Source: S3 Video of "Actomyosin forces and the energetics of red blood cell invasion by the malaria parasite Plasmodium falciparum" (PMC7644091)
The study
The authors make conditional mutants of parasite myosin motors in cultured P. falciparum and film merozoites (the invasive form, around 1 µm) meeting human red blood cells, to test which steps of invasion depend on the motors.

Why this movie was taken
It is an example from the PfMyoA-K764E line after rapamycin, which truncates the endogenous myosin A so that the parasite relies on a second copy carrying K764E, a change designed to disrupt an interaction with phosphorylated S19. Late schizonts (mature, multi-merozoite stage) were held before egress with a PKG inhibitor, mixed with fresh red blood cells, washed and filmed in PBS at 37 °C. Single panel, brightfield, 60x objective, recorded at 3 frames per second; no fluorescent marker is shown. The printed clock is in seconds, from 0 to 199 in the first and last usable frames. Scale bar 2 µm. Letters and an arrowhead may be overlaid by the authors.

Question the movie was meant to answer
What do a merozoite with this mutant motor and the red blood cell it contacts do over time, and how does the encounter end?

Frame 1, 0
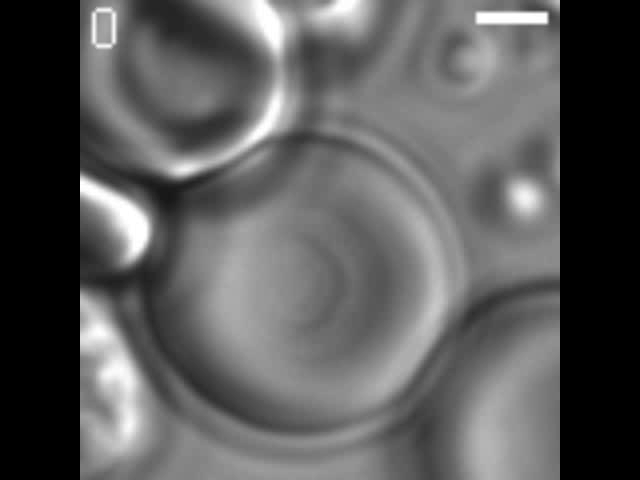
The system is a human red blood cell and the merozoites that could invade it. The red cell is a passive, enucleate disc whose spectrin-actin cortex gives it elastic shape. A merozoite normally attaches, deforms the host membrane, reorients its apex, secretes rhoptry proteins and forms a RON-AMA1 tight junction. Myosin A, anchored in the inner membrane complex, then pulls on short actin filaments coupled to surface adhesins, driving the parasite through that junction into a vacuole. Echinocytosis, a spiky contraction of the host, often follows. Here the only full-length myosin A carries K764E, which removes a contact with phosphorylated S19. In vitro this does not simply weaken the motor: purified K764E moves actin about half as fast as wild type but gives about twice the ensemble force (PMC6650474). The encounter tests which steps tolerate that slower motor.

At clock 0 the central red cell appears unperturbed: about 8 µm across its dark margin, with a smooth outline, a shallow central dimple and no spikes or local indentation. It is pressed against neighbouring cells on one side, where contact slightly flattens the margin. No merozoite is attached yet. Two free bodies of merozoite size lie in the medium nearby, one compact and bright, one fainter and ring-like; either could be a merozoite or debris. The granular body at the edge of the field is possibly an infected cell or its remnant.

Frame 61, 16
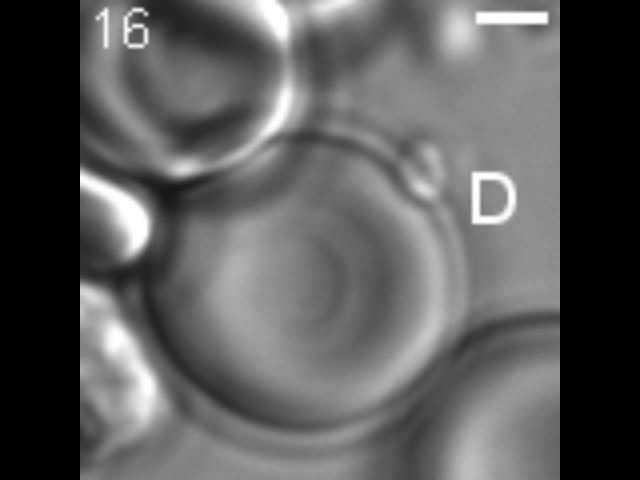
A merozoite has adhered to the red cell and deformed it in two brief pulses. A small ring-like body drifts in from the medium, reaches the rim by clock 5 and stays there, so its surface ligands are probably holding it against flow and Brownian motion. The host outline dips beneath it at clocks 6 to 8, largely relaxes by about 10 as the parasite fades in focus, then dips again at 11 to 13. Each pulse pushes the margin in by only a few tenths of a micrometre. By 14 to 16 the margin has mostly recoiled, leaving a slight cup under the parasite. The authors' "D", probably deformation, spans the second pulse, while the first falls under "A".

In other work, deformation can come in multiple waves and is lost when parasite actin is blocked with cytochalasin D (PMC4344246), so pulses that come and go fit intermittent pulling by the actomyosin motor better than a steady adhesive wrap. Rocking or passive wrapping could still contribute. Strong deformation is usual before successful entry in that study; this one is mild and local. The rest of the disc keeps its shape, and the parasite remains outside.

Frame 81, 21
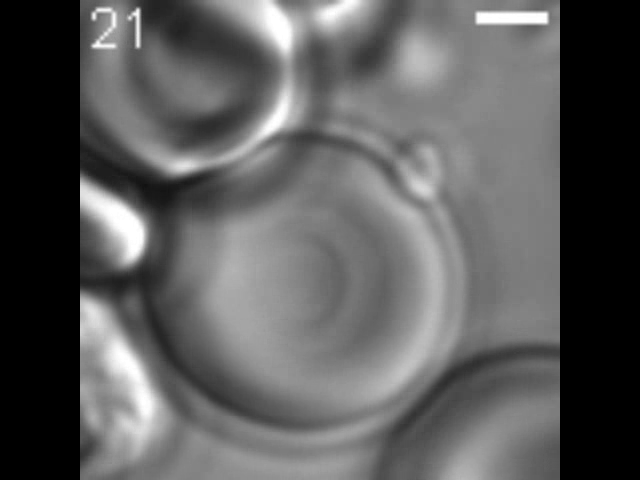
The merozoite has settled into a stationary hold on the red cell. It stays fixed at the same point on the rim through clock 21, seated in a slight cup, neither sinking deeper nor drifting off, while a free refractile body nearby keeps wandering in the medium. Its adhesive contact therefore withstands thermal motion, and the deforming pulses have stopped. The authors' "D" is gone by clock 20, probably marking the end of their scored deformation phase, although the cup beneath the parasite has not fully relaxed.

In other invasions, a quiet interval of seconds separates deformation from entry, while the apically aligned parasite secretes rhoptry proteins and assembles the RON-AMA1 junction. That could be happening here, but brightfield shows neither junction nor secretion, and a parasite that has failed to engage the host would look the same. The host stays smooth and discoid, with no echinocytosis, and most of the parasite still protrudes outside.

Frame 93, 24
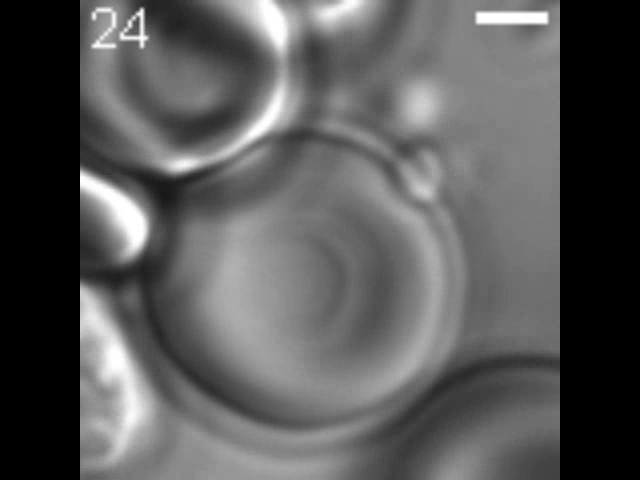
The merozoite stays parked on the red cell, and the system does not visibly advance over these three seconds. The parasite keeps the same place on the rim with most of its body outside. The notch beneath it neither deepens nor relaxes, and its slight change in outline is too small to read as entry or reorientation.

A persistent shallow dent means that something still opposes the elastic recoil of the spectrin cortex. Adhesion-driven wrapping could do this without ongoing motor work, so the stable notch alone does not show that K764E myosin A is still pulling. The hold also survives while a free refractile body keeps wandering and passes close by, and a neighbouring red cell shifts slightly.

The host remains a smooth disc with no spikes. Junction assembly and a motor stall therefore both remain possible, and a pause this short does not yet favour either one.

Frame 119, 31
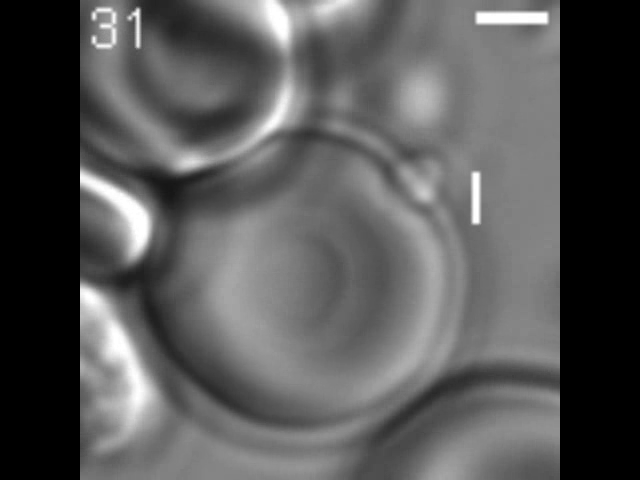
The merozoite has probably begun to enter the red cell, slowly. The authors' "I" appears at clock 25 and stays on, most likely marking internalisation. Over the next six seconds, the part of the parasite protruding beyond the rim becomes smaller and fainter, while its bright base stays at the same contact site. The change is modest: the parasite is still partly outside at clock 31, and a slight tilt or focus shift could contribute.

If this is entry, the pause after deformation lasted only about five seconds. That now favours junction assembly over a permanent stall, although the junction itself is not visible. In other work, myosin A moves the parasite through the RON-AMA1 ring by driving actin rearward, while the host membrane folds inward to become the vacuole. A motor that is slow but not weak, as K764E is in vitro (PMC6650474), could plausibly start entry, with membrane wrapping perhaps helping; completion is not yet shown. The host remains smooth and discoid, so any resistance it offers is local.

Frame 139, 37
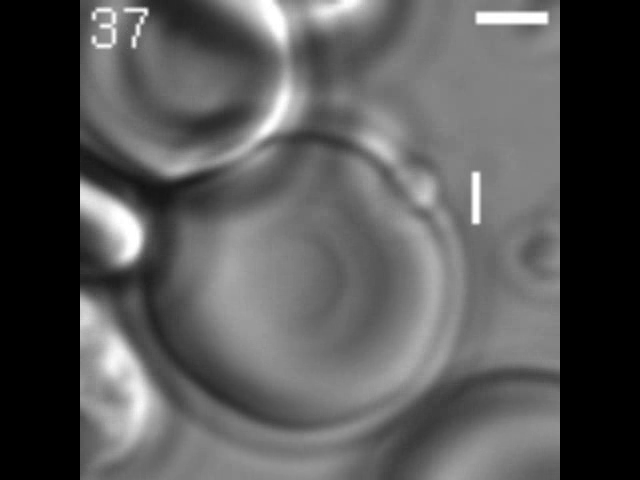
The merozoite is still at the entry site, part of it outside the red cell, so internalisation is at best creeping forward. The authors' "I" stays on, now twelve seconds after it appeared. At clock 37 the exposed part looks slightly lower and rounder against the rim than at clock 31, but the difference is small. The brightening there at clocks 34 to 36 is not a parasite response: the wandering refractile body drifts across the merozoite, then lies beside it along the rim at 37. That body could be a second merozoite or debris, and one moment of proximity does not show adhesion.

In films of unmodified parasites, internalisation averages 10 to 11 seconds and varies little (PMC4344246), so this entry is already running a little long. Slower strokes by K764E would probably lengthen this phase, since the purified mutant moves actin at about half the wild-type speed, though without losing force (PMC6650474). One parasite cannot show that the mutation is the reason. The host remains smooth, without echinocytosis.

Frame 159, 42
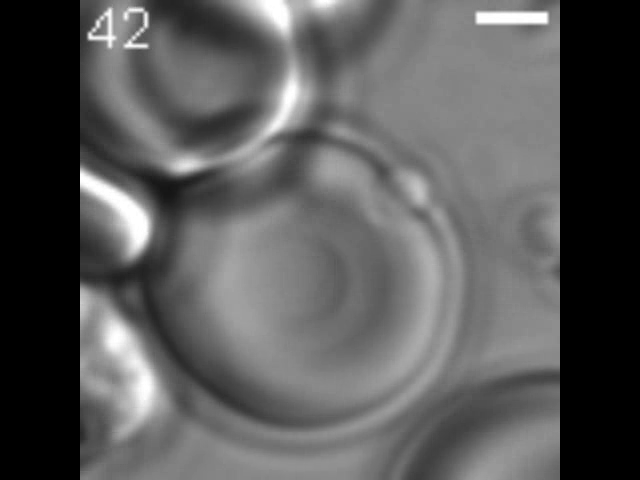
The merozoite is moving into the red cell but has not finished. The authors' "I" persists to clock 41 and is gone at 42, so their scored internalisation phase lasted about 16 to 17 seconds, longer than the 10 to 11 second average for unmodified parasites (PMC4344246). A small bright knob remains at the entry site, lower than at clock 31, and it has been sliding inward slowly since about clock 34. A faint curved contour now lies just inside the rim. These could be the parasite's rear at a closing junction and the edge of a new vacuole, but a stalled, partly wrapped merozoite remains possible. A steady, slow slide is what a slower K764E motor might produce, though host tension or wrapping could set the pace as well.

The brighter patch that crosses the host's outline and shifts about at clocks 40 to 42 is probably the wandering body passing above or below the cell, not the invader moving through the cytoplasm. The host is still smooth, without echinocytosis.

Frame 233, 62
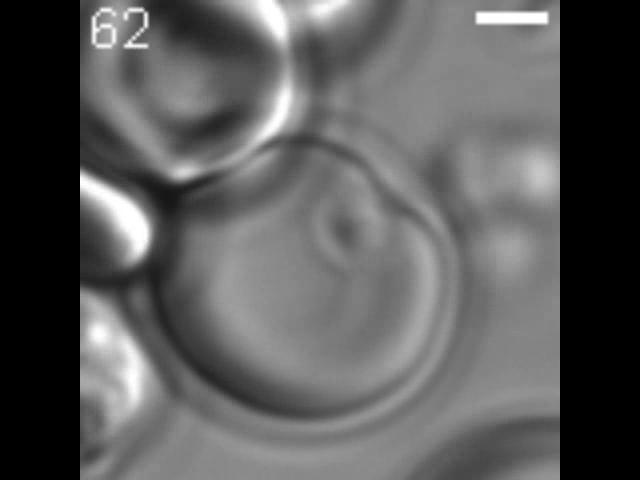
The merozoite now appears to be inside the red cell, so this K764E parasite has very probably completed entry. The exposed knob keeps sliding inward and is lost from the rim by about clock 52, some ten seconds after the authors' "I" ended, and the curved contour beneath it fades over the next five seconds. At clocks 57 to 58, within about a second, a rounded, dark-centred body about 1.5 µm across becomes distinct deeper inside the outline, and it stays there to 62. This is best read as the parasite in its vacuole, and it weakens the stalled-merozoite alternative. Brightfield cannot show the membrane sealing, nor fully exclude a parasite lying above or below the cell.

The mutant motor therefore seems to supply enough work for entry, with membrane wrapping possibly sharing the load. The abrupt appearance probably reflects the parasite turning or coming free of the entry point, since myosin A would no longer have a junction to pull against.

The host has begun to narrow, from about 7.9 to 7.6 µm since clock 42, and its margin flattens at the entry site. This may be membrane taken up by the vacuole or the first sign of contraction; no echinocytic spikes have formed.

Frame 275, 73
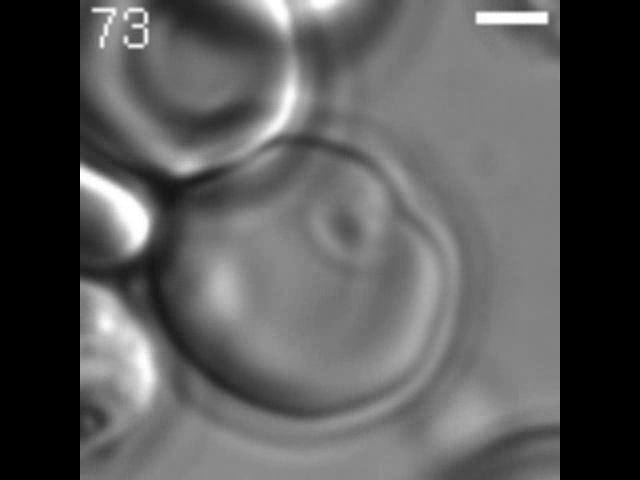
The internalised merozoite is now holding its position inside the red cell, and the host is not yet spiking. The dark-centred body stays in the same place just inside the entry site for the whole eleven seconds, while the free bodies in the medium keep tumbling past. That stability supports a parasite held in a vacuole, perhaps still tethered to the membrane it entered through, rather than one lying loosely above or below the cell. With no junction left to pull on, myosin A probably has no further visible job here.

The host margin is remodelling slightly. The shallow dip at the entry site briefly sharpens into a short fold around clocks 65 to 67, then opens again, with the rim beside the parasite a little more rounded by 73. This could be membrane recoil or the start of a shape response. In other invasions echinocytosis often starts tens of seconds after entry, so its absence is not yet informative.

The bright patch over the opposite side of the host is probably a free body passing out of focus.

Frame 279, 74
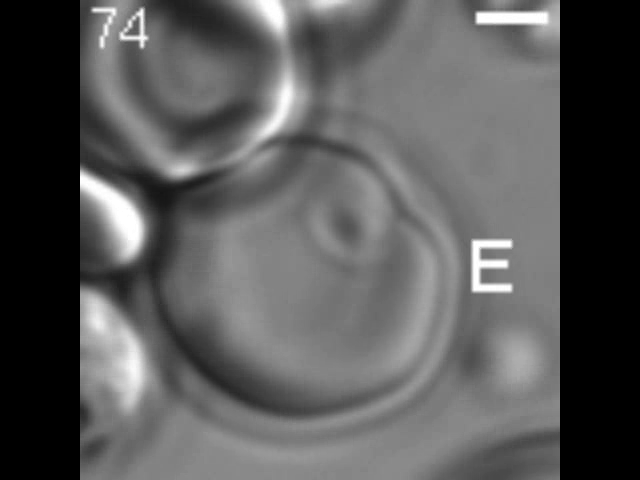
The host red cell has reached the point the authors score as the start of echinocytosis, but it shows no new shape change in this second. Their "E" appears at clock 74, about 32 seconds after the internalisation mark ended, close to the 31 to 38 second averages for unmodified parasites (PMC4344246). The outline has no spikes, and the shallow fold beside the parasite simply persists. The bright patch on the far side vanishes as a free body leaves, so its loss says nothing about the membrane.

What has changed is slower. The host has narrowed to about 7.5 µm from about 8 µm before entry, a steady shrinkage consistent with early contraction. In other work, echinocytosis follows rhoptry discharge and needs external calcium, and insertion of rhoptry material into the outer membrane leaflet is a proposed cause (PMC4344246). Cell-wide narrowing would fit such a whole-cell response rather than local pulling by myosin A, although vacuole formation may also have used some membrane. The parasite stays put.

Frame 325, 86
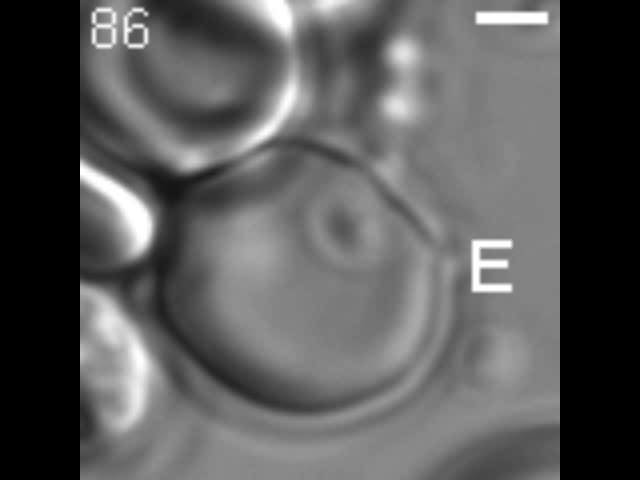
The host red cell is now changing shape along the margin beside the parasite, the first clear deformation since the authors' "E" appeared. Between clocks 76 and 82 the dip at the entry site opens into a nearly straight edge bounded by two angular corners, one with a small pale tip, and this shape holds to 86. The rest of the outline stays smooth while the cell keeps narrowing slowly, to about 7.3 µm, so this is at most early echinocytosis, without a crown of spikes.

An edge pulled straight between corners suggests that bending and tension in the membrane and its spectrin cortex are being redistributed. The same calcium-dependent and lipid changes proposed earlier could do this, though local recoil at the healing entry site remains possible. The parasite stays in place as a rounder, dark-centred ring, so its own movement does not explain the new edge.

The pale patch that crosses the far side of the host from 83 to 86 shifts position from moment to moment, so it is a free body passing out of focus, not membrane buckling.

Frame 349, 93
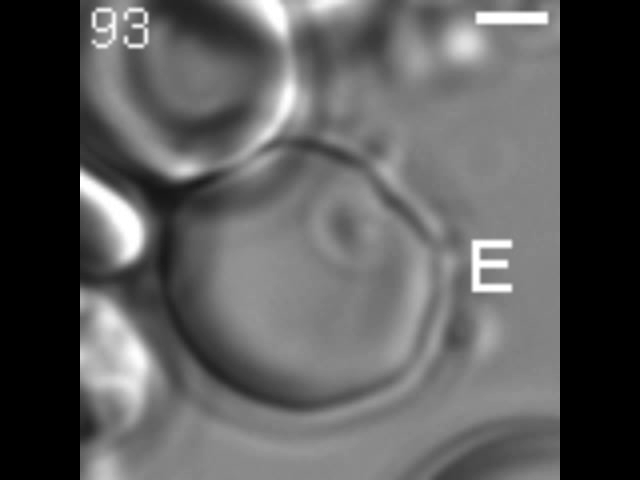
The host red cell's shape response is spreading beyond the entry side, though it is still early. The straight edge beside the parasite and its two corners persist, and the far lower margin, rounded at 86, becomes flatter and more angular by 93. The outline is turning from a disc toward a polygon. Change at several separated places favours a whole-cell shift in membrane and cortex balance over recoil at the entry site alone, in line with the authors' "E". The ion, water or lipid changes behind it remain inferred.

Small dark-and-pale spots sit at both corners and may be nascent spicules seen out of focus. A similar spot beside the margin below the "E" stays put from clock 89. It could be another projection, or the free body that was nearby at 86 and has now settled against the cell.

The parasite keeps its position inside, only less crisp, so its movement is not driving these changes. No full crown of spikes has formed.

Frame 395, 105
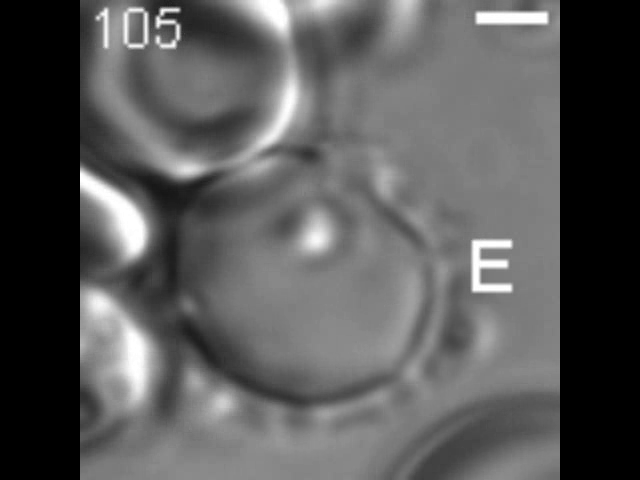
The host red cell has now gone into clear echinocytosis. Over about four seconds, between clocks 96 and 100, its smooth margin breaks up nearly all the way around. Small bumps line the lower edge, a notch with a pale spot kinks the side facing its neighbours, and the rim at the entry site fragments into a flat-topped projection. The new shape then holds to 105. This supports the earlier corner spots as nascent spicules.

The contraction itself is not abrupt. The body had already narrowed from about 8 to 7.1 µm over the preceding minute, and only the last 0.2 to 0.3 µm goes as the spicules form. A slow loss of rounded outline followed by sudden breaking of the margin suggests that a build-up crossed a buckling threshold. Membrane is probably being drawn into spicules, perhaps with water loss, as outer-leaflet expansion outruns the elastic resistance of the spectrin cortex.

The parasite's ring stretches toward the entry site and becomes hard to follow when a bright spot with a dark flank appears beside it at clock 100, within half a second, and stays put. This could be the parasite tilted or refocused by the contracting host, or a spicule seen end-on.

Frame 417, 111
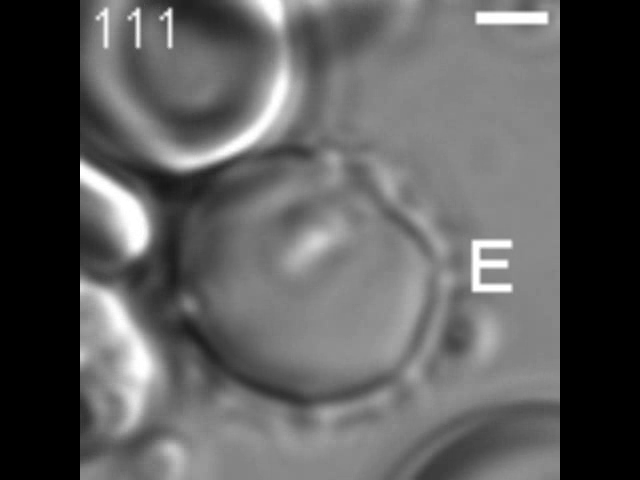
The host red cell stays echinocytic and is now adjusting its shape rather than shrinking further. It remains about 7 µm wide, with small projections around the free margin, and an additional pale bump is distinct by clock 106 between the entry site and the neighbouring cell. This plateau suggests that the spectrin cortex is balancing the bending that drives membrane into spicules, at least briefly.

The contact with the upper neighbour loosens. The neighbour's flattened edge rounds up and its bright rim becomes continuous by 108 to 111, so the stiffening, spiky host is probably holding less flat membrane against it, although slight drift of the neighbour could contribute.

The bright spot near the parasite stretches gradually into a streak nearly 2 µm long, parallel to the fainter bands beside it. This favours a crease in the host membrane over the end-on spicule I suggested, but a tilting parasite remains possible, and its ring is still not resolved. The brightest lower-left "bump" at 105 was the wandering body, which has since moved away.

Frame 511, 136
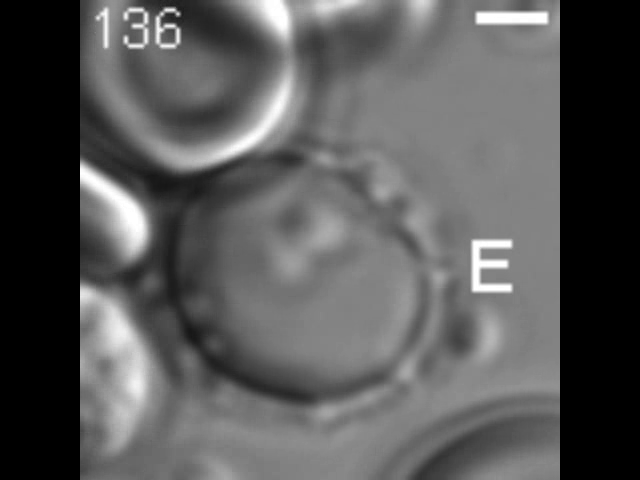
The red cell remains echinocytic but rearranges its surface in one quick step, between clocks 119 and 124, then holds the new pattern to 136. The notch facing its neighbours smooths out, and pale spots appear just inside that margin. At the same time, the central streak breaks into a dark spot under 1 µm wide, flanked by two pale lobes. Changes this far apart within five seconds suggest that the cell rolled slightly or that its spicules shifted together, bringing some into face-on view. The body stays near 7 µm wide, so there is no sign of major further contraction.

The rim near the entry site grows more beaded by 128 to 136, probably as membrane there divides into smaller spicules while the spectrin cortex resists bending.

The crease I favoured now looks less likely to be a single fold. The dark spot could be the parasite coming back into view or the gap between end-on spicules; brightfield cannot decide. No parasite is seen leaving the host.

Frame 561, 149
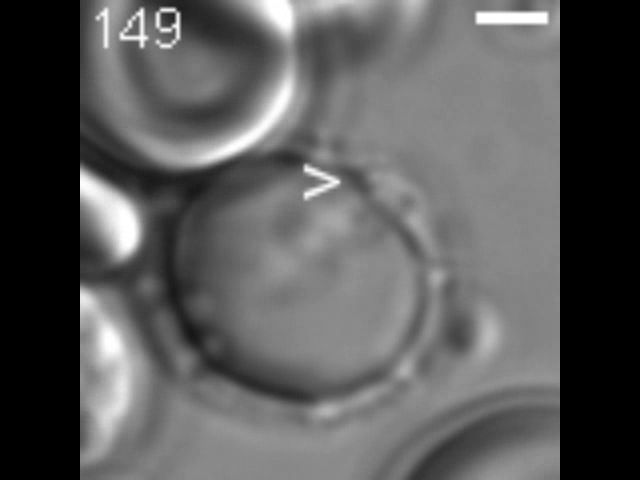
The red cell remains echinocytic and largely stable, with its main change at the old entry site. The authors' "E" is gone by clock 138, yet the body is still about 7 µm wide and the small projections along the lower and far margins keep their places. The spectrin cortex and the outward-bent membrane therefore still seem balanced, with no clear recovery toward a disc.

At the entry site, separate beads gradually merge into a broader pale bulge with a small dark spot by 149. An arrowhead appears there at 142, pointing toward this rim. It may mark the parasite's position or material emerging; spicules merging is the simpler explanation. If the vacuole had not sealed, a contracting host could push a parasite outward, but I see no clearly resolved merozoite leaving.

The central dark spot and pale lobes fade between 145 and 149, more consistent with a slight tilt or focus change than with parasite movement, so the parasite's location remains uncertain.

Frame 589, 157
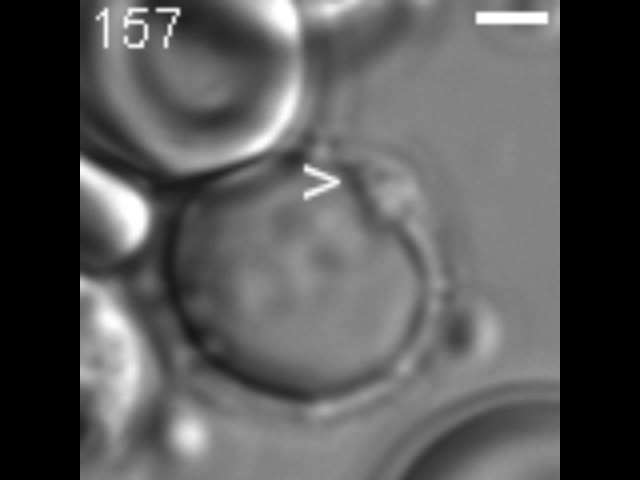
The old entry site is now bulging outward, and this could be the internalised merozoite starting to come back out. The flattened pale swelling there shortens and rounds up, mostly between clocks 151 and 155, into a granular body about 1.5 µm across. Beneath it the host's dark margin bends inward from clock 153 and stays indented. A discrete body seated in a local notch, where the arrowhead points, fits merging spicules less well, so emergence gains ground over the explanation I favoured at 149.

If so, the entry pore may never have sealed, and tension in the contracted host could be squeezing the parasite out. A fluid-filled membrane bleb would look similar, and no parasite has separated. The central dark spot also sharpens again while the bulge grows, so it is either an unrelated surface feature or the parasite itself, still inside.

Elsewhere the host stays about 7 µm wide and echinocytic, and the upper neighbour presses in with a more angular edge.

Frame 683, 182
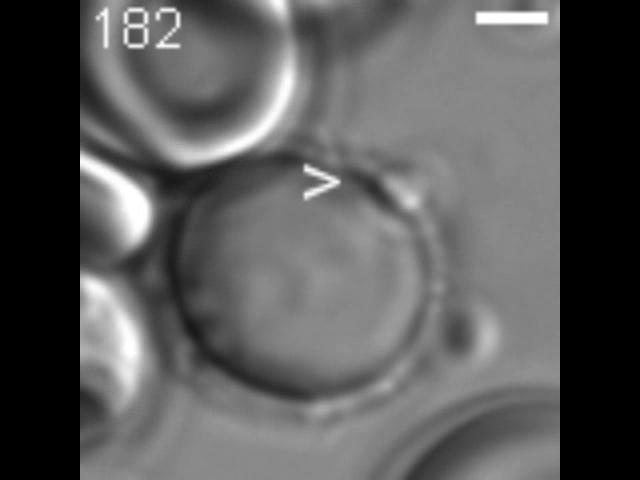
The merozoite now looks more likely to have come back out of the red cell, although brightfield does not settle it. By clock 161 the granular swelling at the old entry site is a compact round body a little over 1 µm wide, beyond the host's dark margin, and no free body is seen arriving there. At 165 it sits slightly farther out and fainter, then flattens into a pale veil by 169 to 173, and is a bright wedge on the rim at 176 to 182. A parasite pushed out through an unsealed pore and then tilting out of focus would fit, but so would a bleb that swelled and collapsed. No merozoite swims off; the body beside the lower margin was already there.

The host then rebounds abruptly at the exit site. Its edge there, notched at 157 and straight by about 165, springs outward by about 0.3 µm within half a second at clock 174 and stays bulged, while the central spots fade over the next few seconds. Recoil that fast suggests a local constraint was released, perhaps the parasite or its membrane link letting go of the pit, or a small roll of the cell. With fewer bumps at the rim, the host may be moving toward a sphero-echinocyte, probably through membrane being pulled into fine spicules or shed, rather than recovering to a disc.

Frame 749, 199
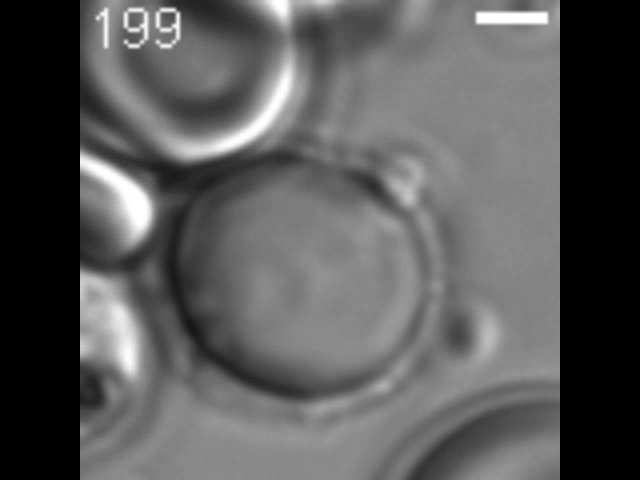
The parasite has probably been expelled but remains tethered to the red cell where it entered. The wedge on the rim rounds up into a compact, ring-like body about 1 µm across at clocks 185 and 188, stretches along the rim by 190 to 194, and rounds up again by 197 to 199 as a granular body a little over 1 µm across. Such repeated switching between round and elongated outlines makes the collapsed bleb I considered at 182 less likely; a solid body rocking on one attachment fits better. The rocking could be Brownian or active, and a persistent vesicle is still possible. It does not leave the host or re-enter.

The host stays rounded, about 7 µm wide, with fine beads along its lower margin, so its spiky-to-spherical change has not reversed.

If this is the merozoite, K764E myosin A still supported apparent entry, but the invasion was not secured. In related *Toxoplasma*, parasite rotation helps membrane scission, and *P. falciparum* lacking the sheddase SUB2, which seal poorly, are sometimes ejected from rounded host cells (PMC7723409). A slower motor might have left this pore open, letting host tension push the parasite out; the movie shows neither motor force nor pore sealing.

